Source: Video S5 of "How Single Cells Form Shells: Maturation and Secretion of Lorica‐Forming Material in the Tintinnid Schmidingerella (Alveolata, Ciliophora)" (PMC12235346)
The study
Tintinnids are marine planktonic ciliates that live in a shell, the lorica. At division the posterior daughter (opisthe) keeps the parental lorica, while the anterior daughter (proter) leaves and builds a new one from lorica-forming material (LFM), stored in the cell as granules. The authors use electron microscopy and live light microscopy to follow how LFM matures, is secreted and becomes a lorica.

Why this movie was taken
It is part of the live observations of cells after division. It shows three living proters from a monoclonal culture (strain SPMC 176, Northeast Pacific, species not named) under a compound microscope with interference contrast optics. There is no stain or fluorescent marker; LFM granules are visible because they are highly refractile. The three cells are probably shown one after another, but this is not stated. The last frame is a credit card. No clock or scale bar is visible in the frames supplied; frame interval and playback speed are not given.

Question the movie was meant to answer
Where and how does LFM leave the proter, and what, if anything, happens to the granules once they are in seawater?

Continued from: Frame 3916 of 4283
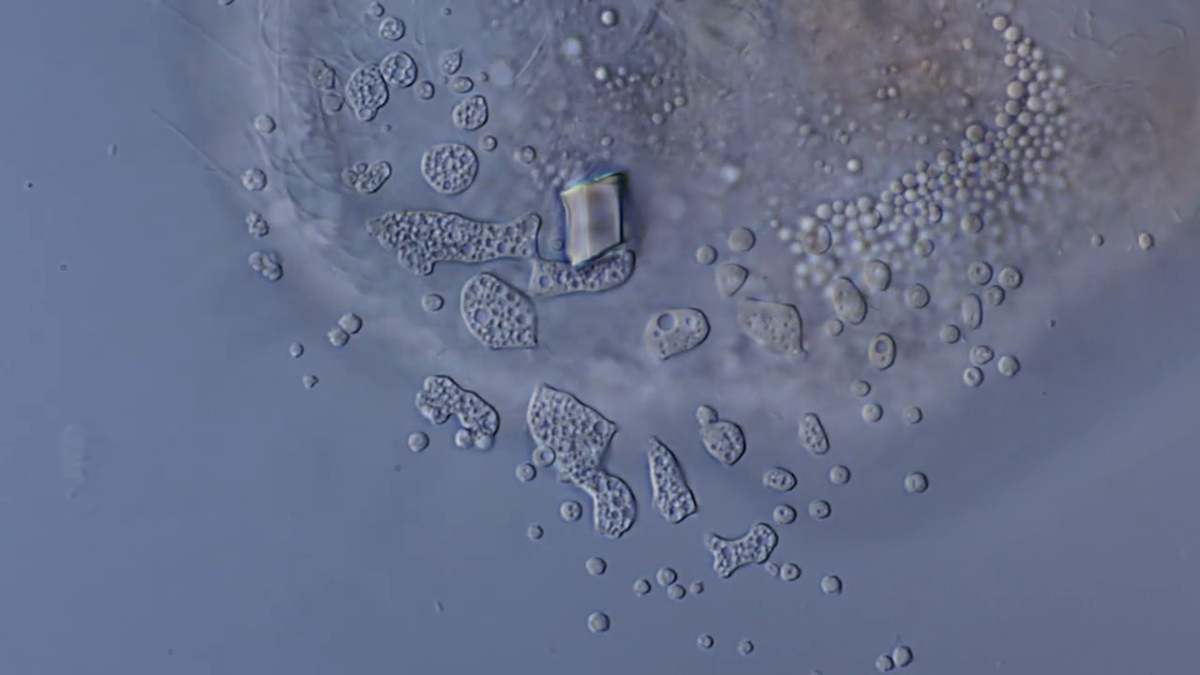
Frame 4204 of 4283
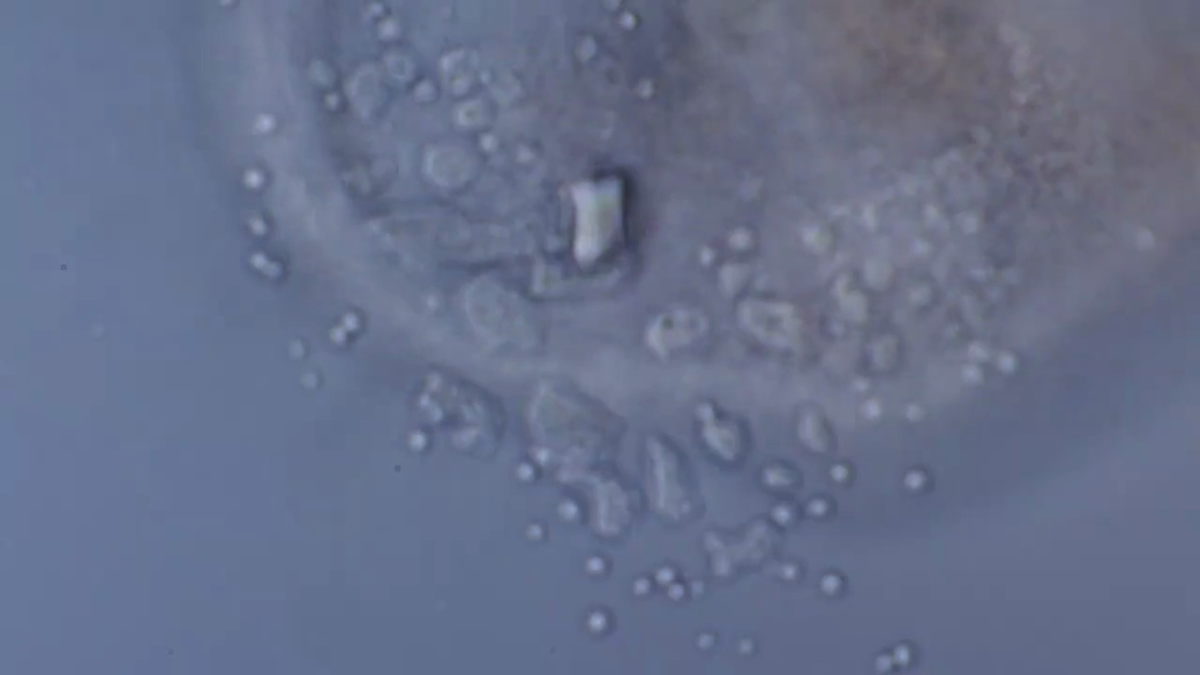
The third proter's released LFM has reached a nearly stable state on the glass. The fused patches are still pitted when last in sharp focus, and by the end they keep essentially the same outlines and neighbours, with no further clear merging. Coalescence has probably slowed because the material is stiffening or pinned to the glass; blur in the last view hides the pits. The lone beads turn from dark to bright as focus shifts, as refractile spheres do, while the patches do so far less, so they are probably flattened films.

Focusing upward shows the still-packed globule sheet just above this layer, then two pale areas, probably macronuclear nodules, and the peristomial cilia. Export therefore looks incomplete. A notch deepens in the cell margin, probably mild body contraction, but no globule crosses there.

The crystal spans the patch layer and the globule level, so it may be wedged beneath the cell or embedded in it. Release through the posterior surface remains an inference; fusion and foaming outside are the better-supported findings.

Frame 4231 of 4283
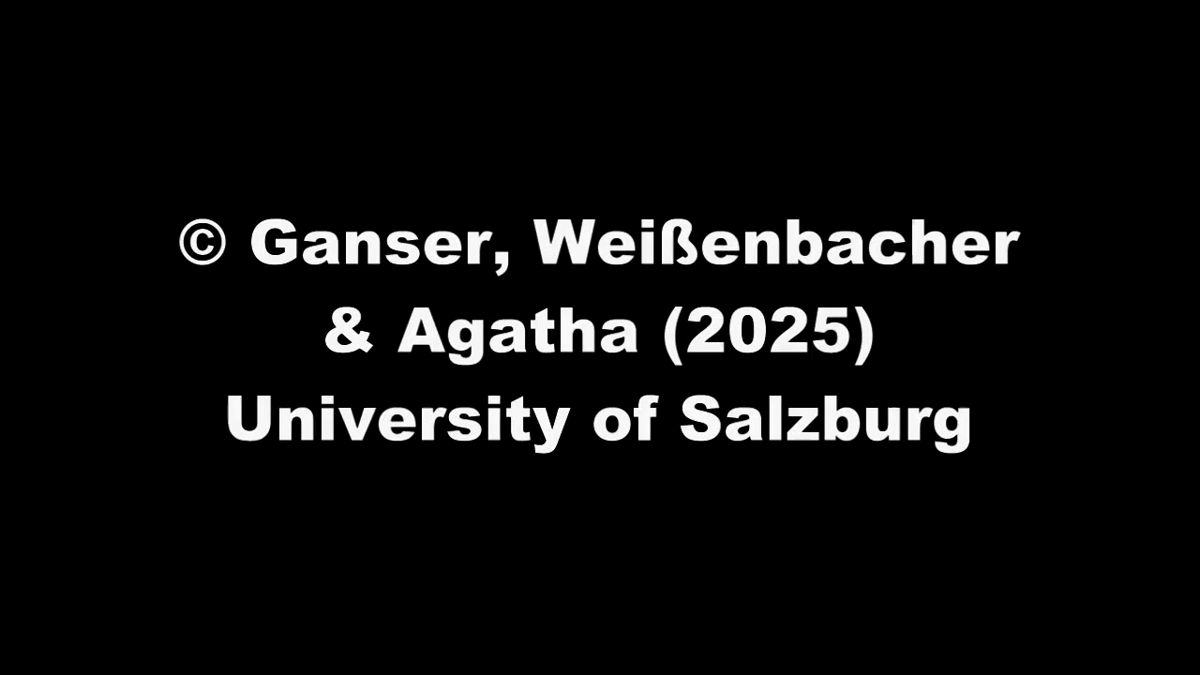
The third proter ends the movie with most of its large-globule store apparently still inside, while the LFM outside stays foamy. When focus rises from the layer on the glass, hundreds of packed globules reappear just inside the posterior margin, smooth and separate. In that same view, part of the largest external patch is sharp and finely pitted with a ring-like inclusion, although the lone beads around it are blurred. That patch therefore probably rises from the glass toward the cell, so calling the patches flattened films was too simple. The crystal is large and faceted at the globule level, with globules around it, which favours a position within the cell.

The picture then fades to the credits. The contrast between smooth globules inside and fused, pitted material outside suggests that LFM coalesces and foams after release, perhaps as a misplaced start on an alveolar lorica wall. The exit route remains inferred: no granule was seen crossing the surface, and no lorica formed.

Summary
A tintinnid proter leaves the parental lorica carrying lorica-forming material (LFM) as granules, which it must export and shape into a new wall. All three proters here lack a lorica and hold large stores of presumed LFM. In the first (to about frame 953), globules form a shallow layer beneath the posterior surface, and similar beads lie outside the posterior flank from frame 73; one clump drifts round the cell (about 217–313). The second (about 969–2330) repeatedly opens and narrows its peristomial cavity, probably by bulging its floor, while globules persist behind the floor and at the posterior edge. The third, at higher magnification (about 2350–4217), has a sheet of hundreds of packed globules along its posterior margin. Outside it lie beads and raspberry-like clumps (2369–2385), replaced by fused patches from about 2913. Some bodies merge and round up (3161–3761), and patches become pitted, levelling off by about 3860. Globules remain packed inside at the last view, and no cell builds a lorica. Fades to black separate many takes, so frame numbers mostly give order; the last take (2873 onward) is labelled a fourfold time lapse of 03.56, probably minutes and seconds.

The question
The movie answers this partly. Its title calls the scenes release of LFM, but where LFM leaves is only suggested: beads lie beside globule-rich posterior margins in the first proter (73, 505) and third (2746, 2872). The second has beads along several margins, where drift or adhesion could place them. No granule is seen crossing the surface, and focus changes prevent depletion from being judged. What happens afterwards is clearer, in the third cell only: external bodies fuse, round up and become foamy within roughly four minutes, while internal globules stay smooth (4112, 4209). Much of the fusion falls in the cut before 2873. Coverslip pressure may have forced material out.

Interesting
First, pits multiply in patches (3161–3860) while their outlines grow by less than about 10%. Fusion may not be required: in the companion Video S4, isolated beads in seawater also gain internal vesicles, mainly the larger ones. Phase separation or water uptake could start the alveolar wall, whose volume is at least 4.5 times that of stored LFM (PMC11853588). I am sure of the pitting, unsure of its cause. Varying calcium, pH or osmolarity around released LFM, followed by electron microscopy, would test this.

Second, the second proter's peristomial floor bulges at least six times in one unbroken take (977–1569). It might help mould or move LFM, or be a response to confinement. Deformation is likely; its function is unknown. Fixed-focus, time-stamped imaging of uncompressed proters, compared with opisthes, could separate these.

Third, the third proter holds globules of different sizes (2746), and its released clumps look made of smaller spherules (2385). Late dividers place a peripheral stripe of small granules among bigger ones (PMC11853588), and the companion Video S3 calls the small granules mature and migrating to the membrane. Small granules may therefore be released first, leaving larger, less mature ones inside. I am moderately sure of the size difference, unsure of the release order. Tracking granules at the membrane at fixed focus, with correlative electron microscopy, would test it.

